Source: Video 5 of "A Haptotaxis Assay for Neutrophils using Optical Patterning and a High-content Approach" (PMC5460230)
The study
The authors use a laser to bind a fluorescein-tagged formyl peptide (a neutrophil attractant) to BSA-coated glass in chosen patterns, cover it with agarose, seed human blood neutrophils in a 2 mm well punched in the gel, and track cells in the space between glass and agarose.

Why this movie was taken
It compares two adjacent homogeneous peptide patterns (no gradient within either), each described as 400 µm wide. Above the horizontal line the peptide is at one fifth (20%) of saturation; below the line it is at saturation. Neutrophils carry the DNA dye LDS751, shown in grey (epifluorescence, 10x objective); the peptide itself is not shown in this channel. The crowded bright area at left, with a curved edge, should be the seeding well (not labelled in the frames); the dark area at right is then the under-agarose space. Clock in mm:ss, 00:00 to 30:50, one frame every 5 s. Scale bar 100 µm.

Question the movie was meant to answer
Does the amount of surface-bound formyl peptide affect how often neutrophils leave the well and enter the under-agarose space?

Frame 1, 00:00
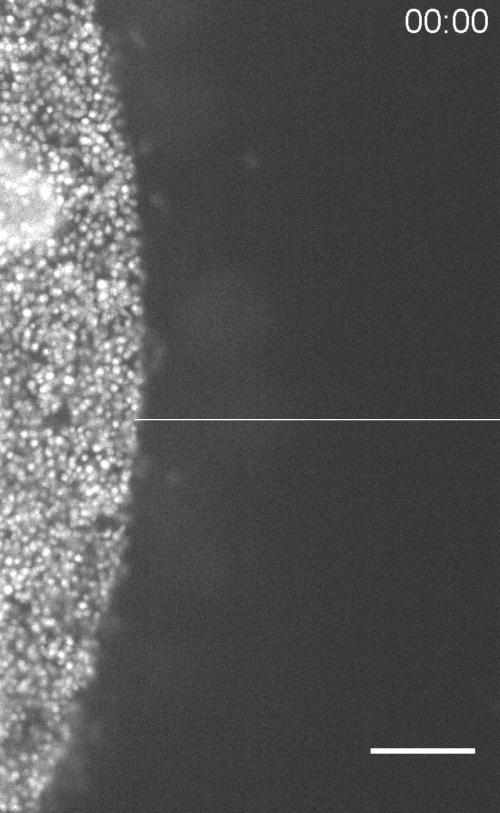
Human neutrophils sit densely packed in the seeding well and have barely begun to enter the narrow space between agarose and glass. LDS751 reports mainly their DNA, so each bright spot is roughly one nucleus, and protruding cell fronts would go unseen. The spots crowd up to the curved gel edge, while the space beyond is almost empty on both sides of the line. A few faint, blurred spots lie outside the edge on both patterns, including a small group against the saturated edge far from the line. They could be early entrants or out-of-focus cells; they are too few to compare the two patterns, but that group may be a slight head start.

From other work, formyl peptide binds FPR1, a Gi-coupled receptor (PMC9445081) that drives PI3K and Rac signalling and Arp2/3-dependent actn growth at the front, while RhoA and myosin contract the rear. To enter, a neutrophil must push a front under the gel, gain traction on the coated glass, probably through β2 integrins such as Mac-1, and squeeze its lobed nucleus through.

Because each pattern is uniform, the peptide gives no direction within it. The test is whether more bound ligand, saturating below the line and 20% above, makes cells cross the edge more often. Both patterns face a similarly crowded stretch of well, so cell supply looks roughly comparable at the start.

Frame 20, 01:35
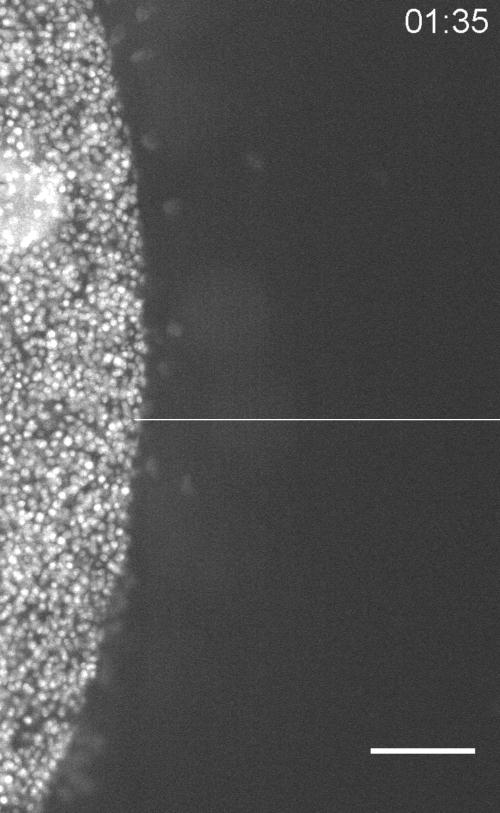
A handful of neutrophils are now crawling under the agarose, so at least some of the faint spots noted at the start were early entrants. Just above the line, one nucleus moves steadily by about 20 µm in 95 s, chiefly along the gel edge away from the line and only about 10 µm outward. Another higher up and one just below the line each advance about 15 µm, roughly 10-15 µm/min overall, a pace that fits active crawling. One nucleus farther out on the 20% side barely moves, so being under the gel does not guarantee migration.

The outward part of these paths needs no peptide gradient: cells enter from a packed edge, open space lies ahead, and a polarized front tends to persist. Peptide signalling through FPR1 may sustain that front.

Entrants are still few, roughly ten distinct nuclei on each side, so saturating peptide shows no early advantage. On the saturated side many belong to the group already beside the edge at the start. Sharper focus now reveals faint nuclei more easily, so the apparent increase is not all new entry.

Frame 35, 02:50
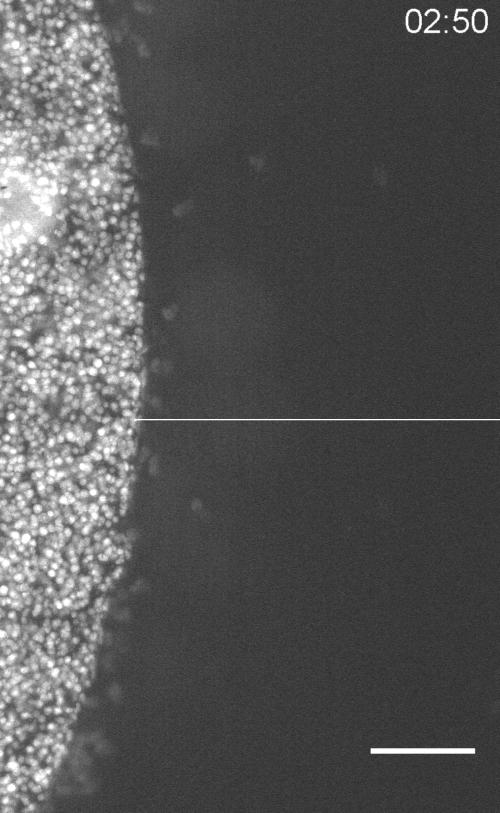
Neutrophils keep squeezing under the gel one at a time, and those already inside steer differently from one another. On the saturated side, the leading nucleus travels about 20 µm in 75 s (roughly 16 µm/min), outward and away from the line. On the 20% side, one nucleus covers nearly as much ground but runs along the well edge, ending slightly closer to it, while another higher up advances outward about 10 µm. This weakens my earlier suggestion of a general outward bias: FPR1 signalling on a uniform pattern probably sustains a polarized front without setting its direction.

Close to the line, two new nuclei emerge on the 20% side and one on the saturated side, then mostly linger within about 20 µm of the edge. They may still be establishing grip or working against the gel, but LDS751 cannot show this. The two farthest nuclei barely move. More nuclei also stand clear of the lower edge, so neither peptide density yet clearly favours entry.

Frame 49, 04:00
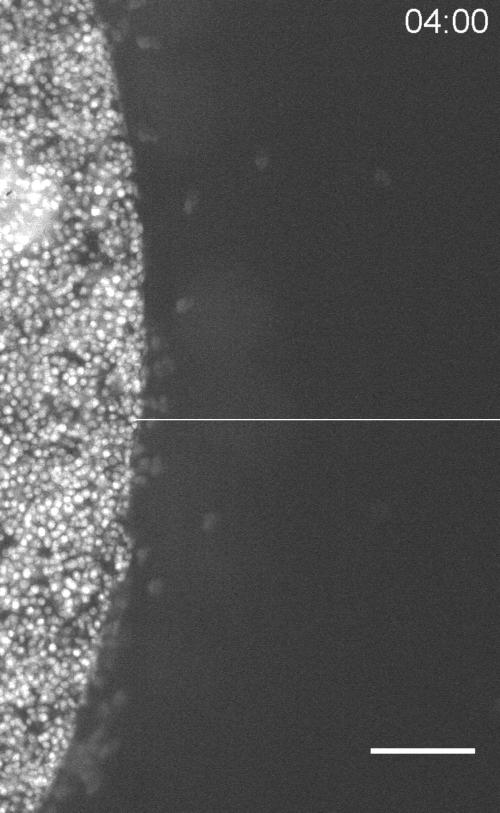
Neutrophils on both patterns cross the gel edge and crawl at similar speeds, so this early migration is not limited to saturating peptide. On the saturated side, the leading nucleus moves quickly away from the edge and the line (about 17 µm in 45 s), then nearly stalls, while another nucleus lower down advances about 16 µm outward over the 70 s. On the 20% side, one nucleus covers a similar distance at a steadier pace.

The stall is probably the cell's own front weakening or reorganising, since the pattern is meant to be uniform there; temporarily poor grip or the nucleus catching under the gel would look the same.

Near the line, one or two more nuclei show on each side, but most of the earlier ones stay within about 20 µm of the edge. Getting the nucleus past the edge and then moving on therefore look like separate steps. The farthest nucleus still barely moves, and entry remains too sparse to favour either density.

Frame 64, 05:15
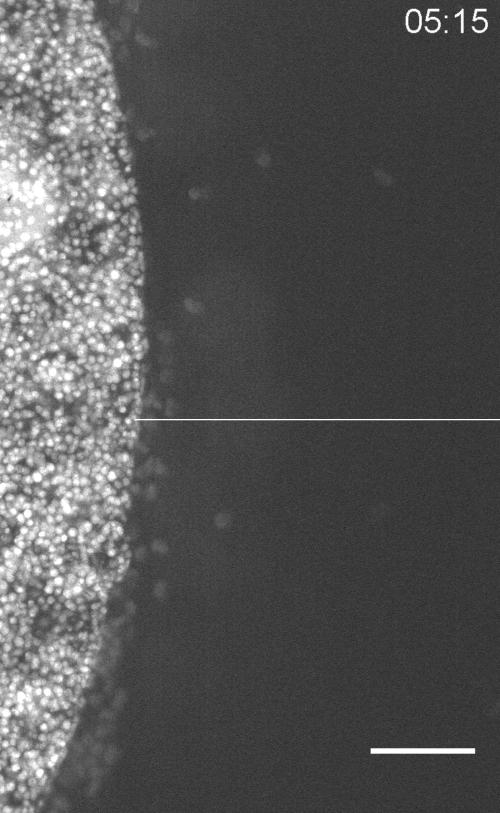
The stalled leader on the saturated side starts moving again, so its pause was temporary. Its nucleus goes about 12 µm straight outward in 75 s, having earlier veered away from the line, as if the cell had re-formed its front. A brief nuclear snag would look similar.

Behind it, a nucleus that was just clearing the edge advances about 17 µm, much of that in one 30 s burst between short pauses, and another appears close behind it at the edge. FPR1 signalling may repeatedly rebuild the actin-driven front, while the tight space adds resistance; a nuclear dye cannot separate the two.

On the 20% side, two nuclei each move about 10 µm, one also turning away from the line, while the two farther out hardly move. Nuclei near the line creep outward on both sides, so the edge zone is slow rather than a firm block. A difference in entry begins to show: roughly 27 nuclei now stand clear of the saturated edge against 15 on the 20% side. Most of the excess lies far from the line, where a few cells were outside from the start, so dose is not yet the only explanation.

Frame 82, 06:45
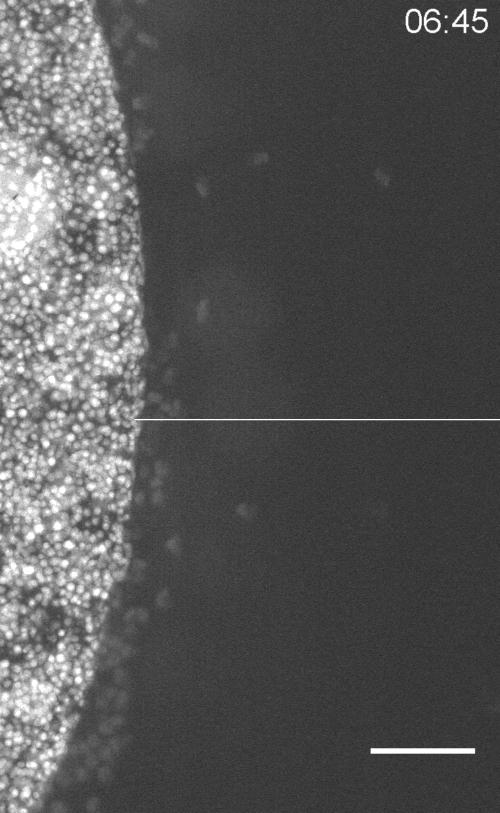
Neutrophils that have cleared the edge differ more in persistence, and the fastest is again on saturating peptide. The saturated-side leader keeps crawling without another stall, covering about 24 µm in 90 s (roughly 16 µm/min). It first drifts back toward the line, then straightens outward, so its earlier veer was not a lasting bias. A stable actin-driven front that keeps re-aiming would do this on uniform ligand. Behind it, one nucleus advances about 13 µm, while another shifts only about 7 µm, mostly along the edge.

On the 20% side, two nuclei move about 10 µm each, and both swing from pointing outward to lying more along the edge. That may mean turning cells or lobes rearranging under the gel; nuclear shape alone cannot say. The two farther out still hardly move.

Edge nuclei continue to creep out on both sides, including far from the line on the 20% side. The saturated band is now clearly fuller, with roughly 32 nuclei clear of the edge against 18, and the excess no longer depends only on the group present at the start. More bound ligand may be raising entry, though uneven gel contact along the edge could do the same.

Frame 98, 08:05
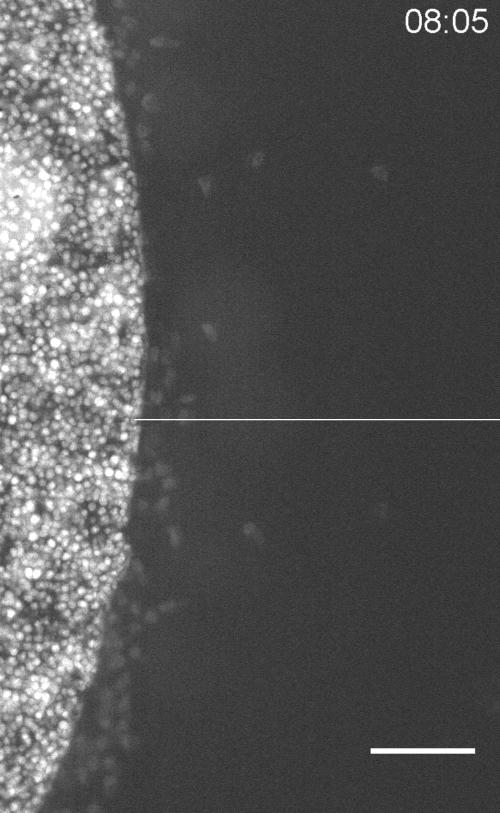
The roaming neutrophils stay motile but turn instead of spreading outward, and a cell on 20% peptide now keeps pace with the saturated-side leader. The leader turns away from the line and runs roughly along the well edge, about 20 µm in 80 s, over half of it in a 25 s burst with its nucleus elongated along the path. The 20%-side cell travels about as far toward the line, mostly in the first 40 s, then slows as its nucleus tilts outward. It moved along the axis its nucleus had already taken at 06:45, which favours turning over passive lobe rearrangement. Both probably re-form an actin-driven front in a new direction, as expected on uniform ligand, so the leader's earlier speed was not a sign of dose.

Recruitment continues on both sides: two nuclei high on the 20% edge advance about 12-16 µm, and one near the lower saturated edge stretches outward, perhaps squeezing under the gel or overlapping a neighbour. The two distant nuclei still barely move. Entry, unlike the speed of these two cells, still differs: roughly 35 nuclei are clear of the saturated edge against 21.

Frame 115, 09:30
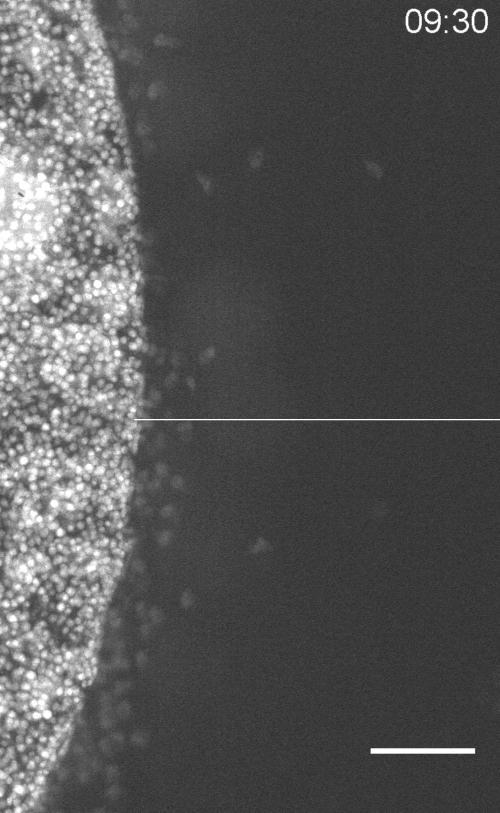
Cells under the gel keep re-orienting, and two neighbours near the line part ways. On the 20% side, one nucleus edges outward, then swings to run about 16 µm away from the line. Another creeps about 9 µm across the line onto saturating peptide. This boundary is the only place with a step in ligand, but one slow crossing beside a cell heading the opposite way does not show haptotaxis.

Farther out, the cell heading toward the line covers another 20 µm. Its nucleus then tilts back toward the well and stalls, probably as its front re-forms. The saturated-side leader travels about 16 µm, then slows as its nucleus shortens, perhaps because polarity weakens.

The stretched signal near the lower saturated edge resolves into a compact nucleus well clear of those behind it, so that cell is properly under the gel; the elongation was probably a squeezing nucleus, overlap, or both. The farthest 20%-side nucleus, nearly static until now, creeps about 6 µm back toward the well. The saturated side keeps its lead in entrants, roughly 33 to 23, but neither band gains much in this interval.

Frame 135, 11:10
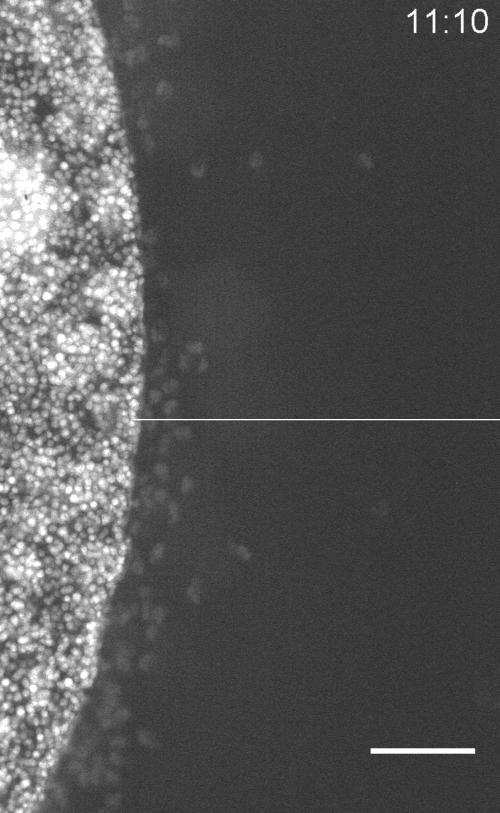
The neutrophils farthest from the well turn back on both peptide densities, while cells nearer the edge keep pushing out. The saturated-side leader reverses and crawls about 20 µm toward the well, half of it in the last 35 s as its nucleus elongates along the new path. On the 20% side, the cell that had stalled backtracks about 14 µm, mainly toward the well, and the farthest cell travels about 19 µm, both wellward and away from the line, so it is motile after all. The nucleus between them stays put, which argues against drift.

Uniform ligand would allow such reversals as a front collapses and re-forms elsewhere. In other settings, crowded neutrophils release LTB4, which attracts others (PMC7372224), so a pull from the well is possible, but four or so cells cannot show it.

Near the line on the 20% side, one nucleus runs about 20 µm outward and away from the line as a neighbour retreats, leaving them close together. The boundary-crosser barely advances. Several saturated-side nuclei gain about 8-10 µm outward, and their band grows to roughly 41 nuclei while the 20% side stays near 23, so the gap in entry widens.

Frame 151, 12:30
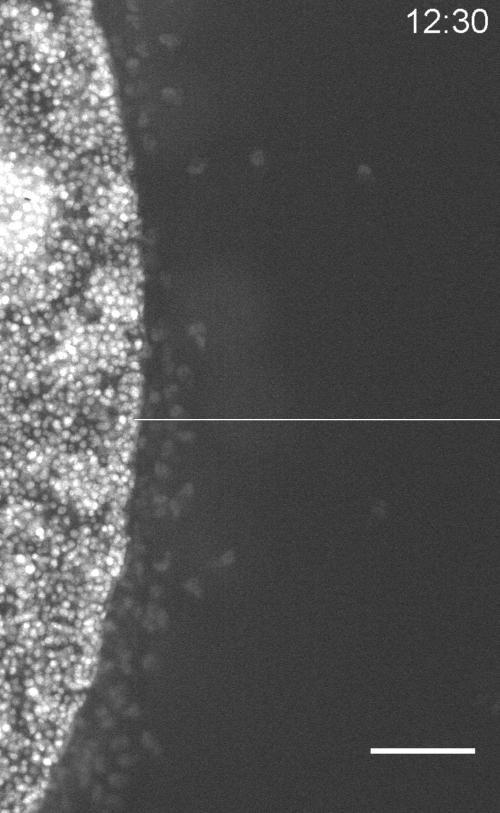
Neutrophils keep turning under the gel, but those farthest out no longer share a direction, which weakens a common pull from the well as the explanation for their reversals. The saturated-side leader nearly stalls for 25 s, its nucleus swings round, and it then crawls about 16 µm toward the well and away from the line with that nucleus elongated along its path. The pause and turn suggest that its front re-formed. The farthest 20%-side cell turns from its return toward the well and moves about 10 µm toward the line.

Near the line on 20% peptide, two nuclei travel the same way, away from the line. The rear one covers about 23 µm against roughly 16 µm, nearly closing the gap. It may be following the other's LTB4 or gel already loosened ahead of it, but chance convergence is equally possible.

A nucleus high on the 20% edge and one behind the saturated-side leader each shift about 10 µm, while the boundary-crosser only creeps. Roughly 44 nuclei are now clear of the saturated edge against 24, the widest ratio so far. Yet the 100 µm stretches directly either side of the line hold similar numbers, about ten each, and part of the gap comes from a sparsely entered stretch farther up the 20% edge. The dose effect is visible but could be mixed with uneven gel contact.

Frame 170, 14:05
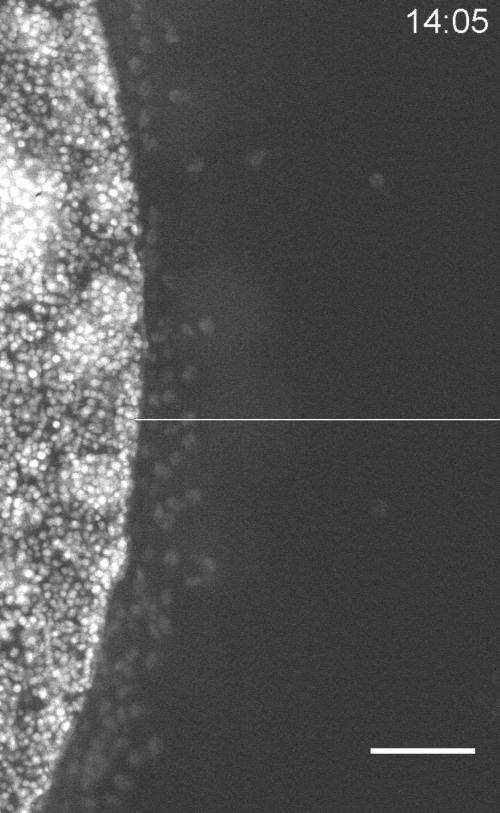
The neutrophils under the gel keep reversing individually, which weakens my idea that one of the pair near the line was following the other. From about 13:20 their nuclei visibly separate: one edges about 9 µm outward while the other moves about 15 µm back toward the well and away from the line. Independently re-forming fronts on uniform ligand would do this, so their meeting was probably chance.

The farthest 20%-side cell turns outward again, covering about 15 µm at an angle toward the line, its nucleus briefly stretched along that path. The saturated-side leader does the opposite, speeding up over the last 45 s to finish about 18 µm nearer the well, beside a neighbour that has itself shifted about 10 µm toward the line. Contact or a local LTB4 signal is possible, but one approach cannot show either.

At the line, another nucleus, apparently from the 20% side, arrives by 13:20 and then lingers, so the ligand step does not visibly pull it across. Nuclei creep outward on both sides, and the saturated band stays fuller, with roughly 50 nuclei clear of the edge against 28.

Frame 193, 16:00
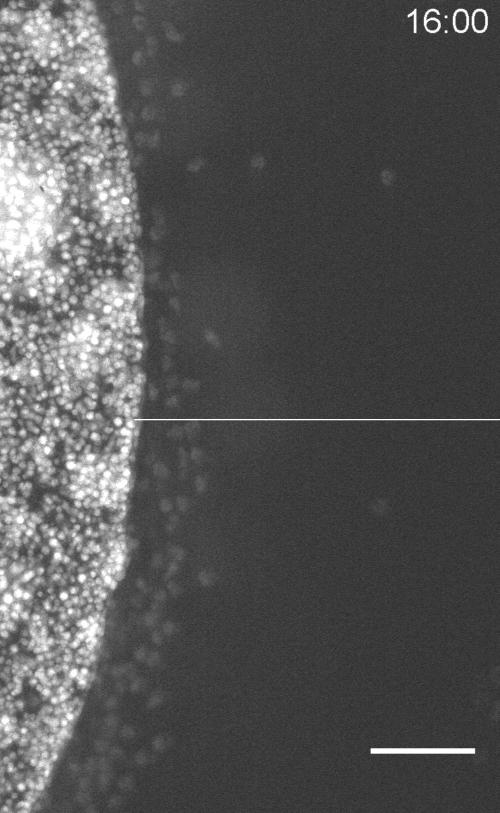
Neutrophils beside the well keep advancing and reversing independently, even within touching distance. On the saturated side, the leader and its neighbour separate by 15:00: one returns about 25-30 µm toward the well and joins the nuclei near the edge, while the other ends slightly outward and stays. Their overlap hides which is the leader, but the parting argues against lasting attraction between them.

On the 20% side, the outer cell of the pair near the line barely moves until 15:40, then travels about 9 µm in 20 s toward the line with its nucleus elongated, as if a new front had just formed. The farthest cell creeps about 11 µm outward, then stalls.

The neutrophil that lingered at the line now appears to move about 10 µm onto saturating peptide. That could reflect the ligand step, but a saturated-side cell also moves about 13 µm outward and toward the line, so haptotaxis remains unproven.

More nuclei clear the edge on both sides. The saturated band is also moving away from the gel edge: about 44 nuclei lie more than 20 µm out, against 21 on the 20% side. Fewer now sit right beside the saturated edge, so new entry there may be slowing.

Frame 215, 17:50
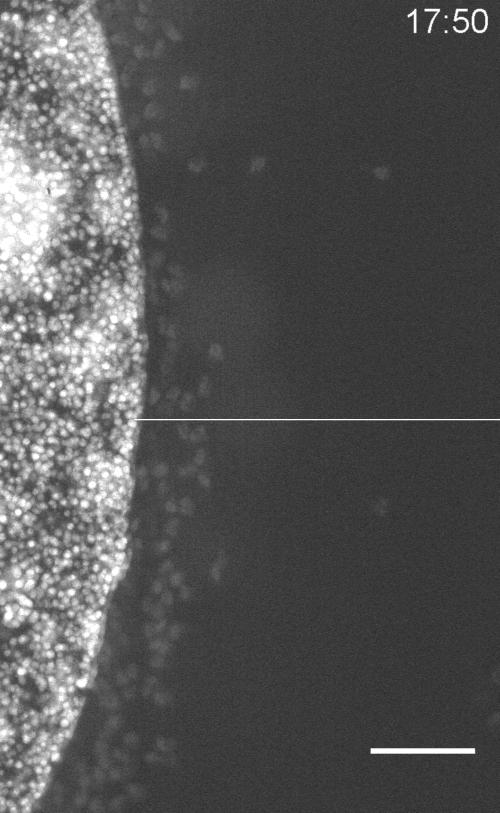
The neutrophils outside the well advance slowly, in short bouts at different times, which suggests that each cell is rebuilding its own front. On the 20% side, the outer cell of the pair near the line creeps about 10-14 µm toward the line, mostly by 17:15. It then stalls as its nucleus rounds up, probably because its polarity is weakening.

Another cell just above the line advances about 13 µm outward instead of crossing, and the nuclei just below the line stay within about 10 µm of where they were. The ligand step therefore still gives no sustained pull, so the earlier crossing looks less like haptotaxis.

On saturating peptide, the cell left ahead after the leader's return moves about 14 µm outward and toward the line. Its nucleus stretches along the edge after about 16:55, consistent with a turn. The farthest 20%-side cell reverses again, drifting about 7 µm wellward, while its two neighbours stay put.

Nuclei beside the well continue to shuffle outward on both sides. The saturated band is not only denser but lies farther out, typically about 43 µm from the edge against 24 µm on the 20% side. Earlier entry, crowding from behind or steadier outward steps could each explain that.

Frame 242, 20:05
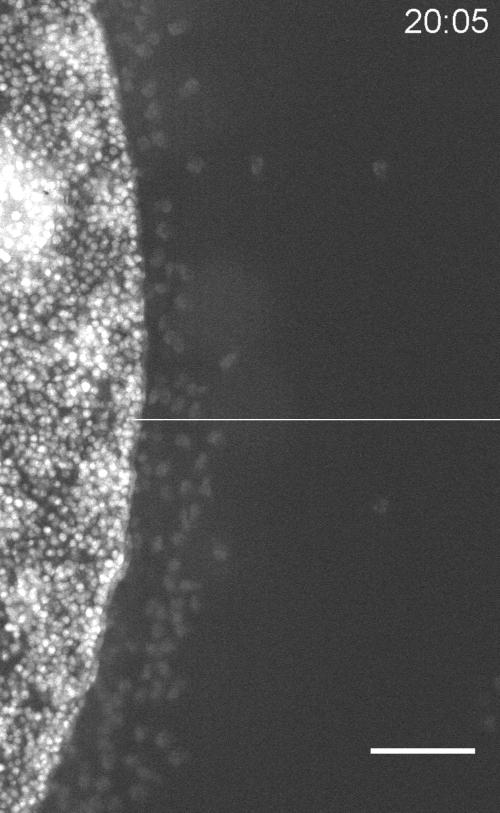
Neutrophils on saturating peptide now move outward as a loose band, while on the 20% side most nuclei beside the well shuffle with little net advance. The typical saturated-side nucleus gains about 5 µm outward against about 1 µm on the 20% side, although cells step at similar speeds on both. Direction rather than pace therefore differs. Open space ahead and crowding behind could push the denser band outward without any direct effect of dose. The outermost nuclei low on the saturated edge gain very roughly 10 µm, and more stand clear there than on the 20% side.

Just below the line, one nucleus leaves its neighbour and moves about 17 µm outward, mostly between 18:35 and 19:40, stretching along its path before rounding up. It runs nearly parallel to the line, so the ligand step does not explain its direction. Just above the line, another nucleus slips about 8 µm wellward.

The saturated-side cell thought to be turning did turn: it travels about 14 µm toward the line, slowing as its nucleus rounds. The stalled 20%-side cell resumes, advancing about 14 µm toward the line, then outward, probably on a rebuilt front. The distant cells stay nearly still.

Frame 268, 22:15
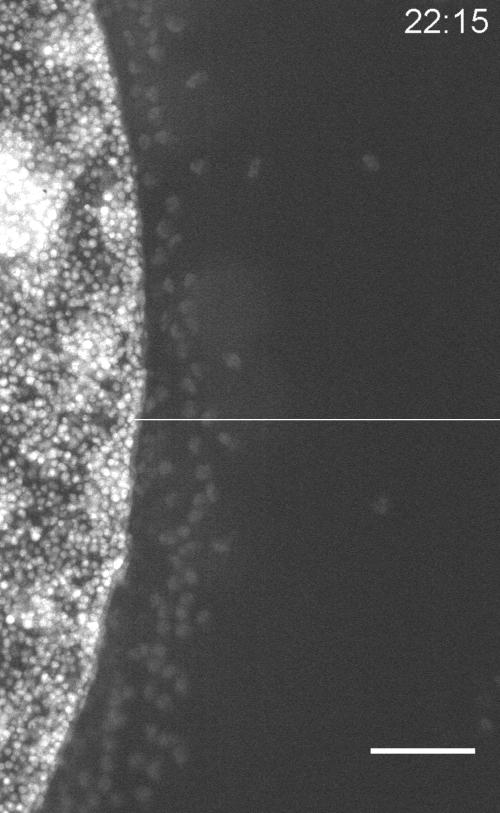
The neutrophils near the well now inch outward on both peptide densities by similar amounts, so the contrast at 20:05 was temporary. Several nuclei on the 20% side gain about 6-9 µm in 130 s, while many at the saturated margin gain 5-10 µm. That net pace is well below single-cell bursts, probably because pauses and reversals cancel much of the crawling. The saturated band still extends farther from the edge and holds more nuclei, so denser peptide plausibly favours entry. Its number, though, has barely risen since 17:50, so most of that advantage was gained earlier.

Just below the line, the outermost nucleus stretches, then moves about 9 µm outward. Just above it, another nucleus reaches the line by about 21:10 and lingers, again showing no clear pull by the ligand step. The 20%-side cell that had resumed stalls and rounds up, and the turning saturated-side cell also stalls, as if both had lost polarity. The farthest 20%-side cell creeps about 10 µm wellward.

Inside the well, cells thin beside the upper 20% edge, so cell supply may no longer be equal.

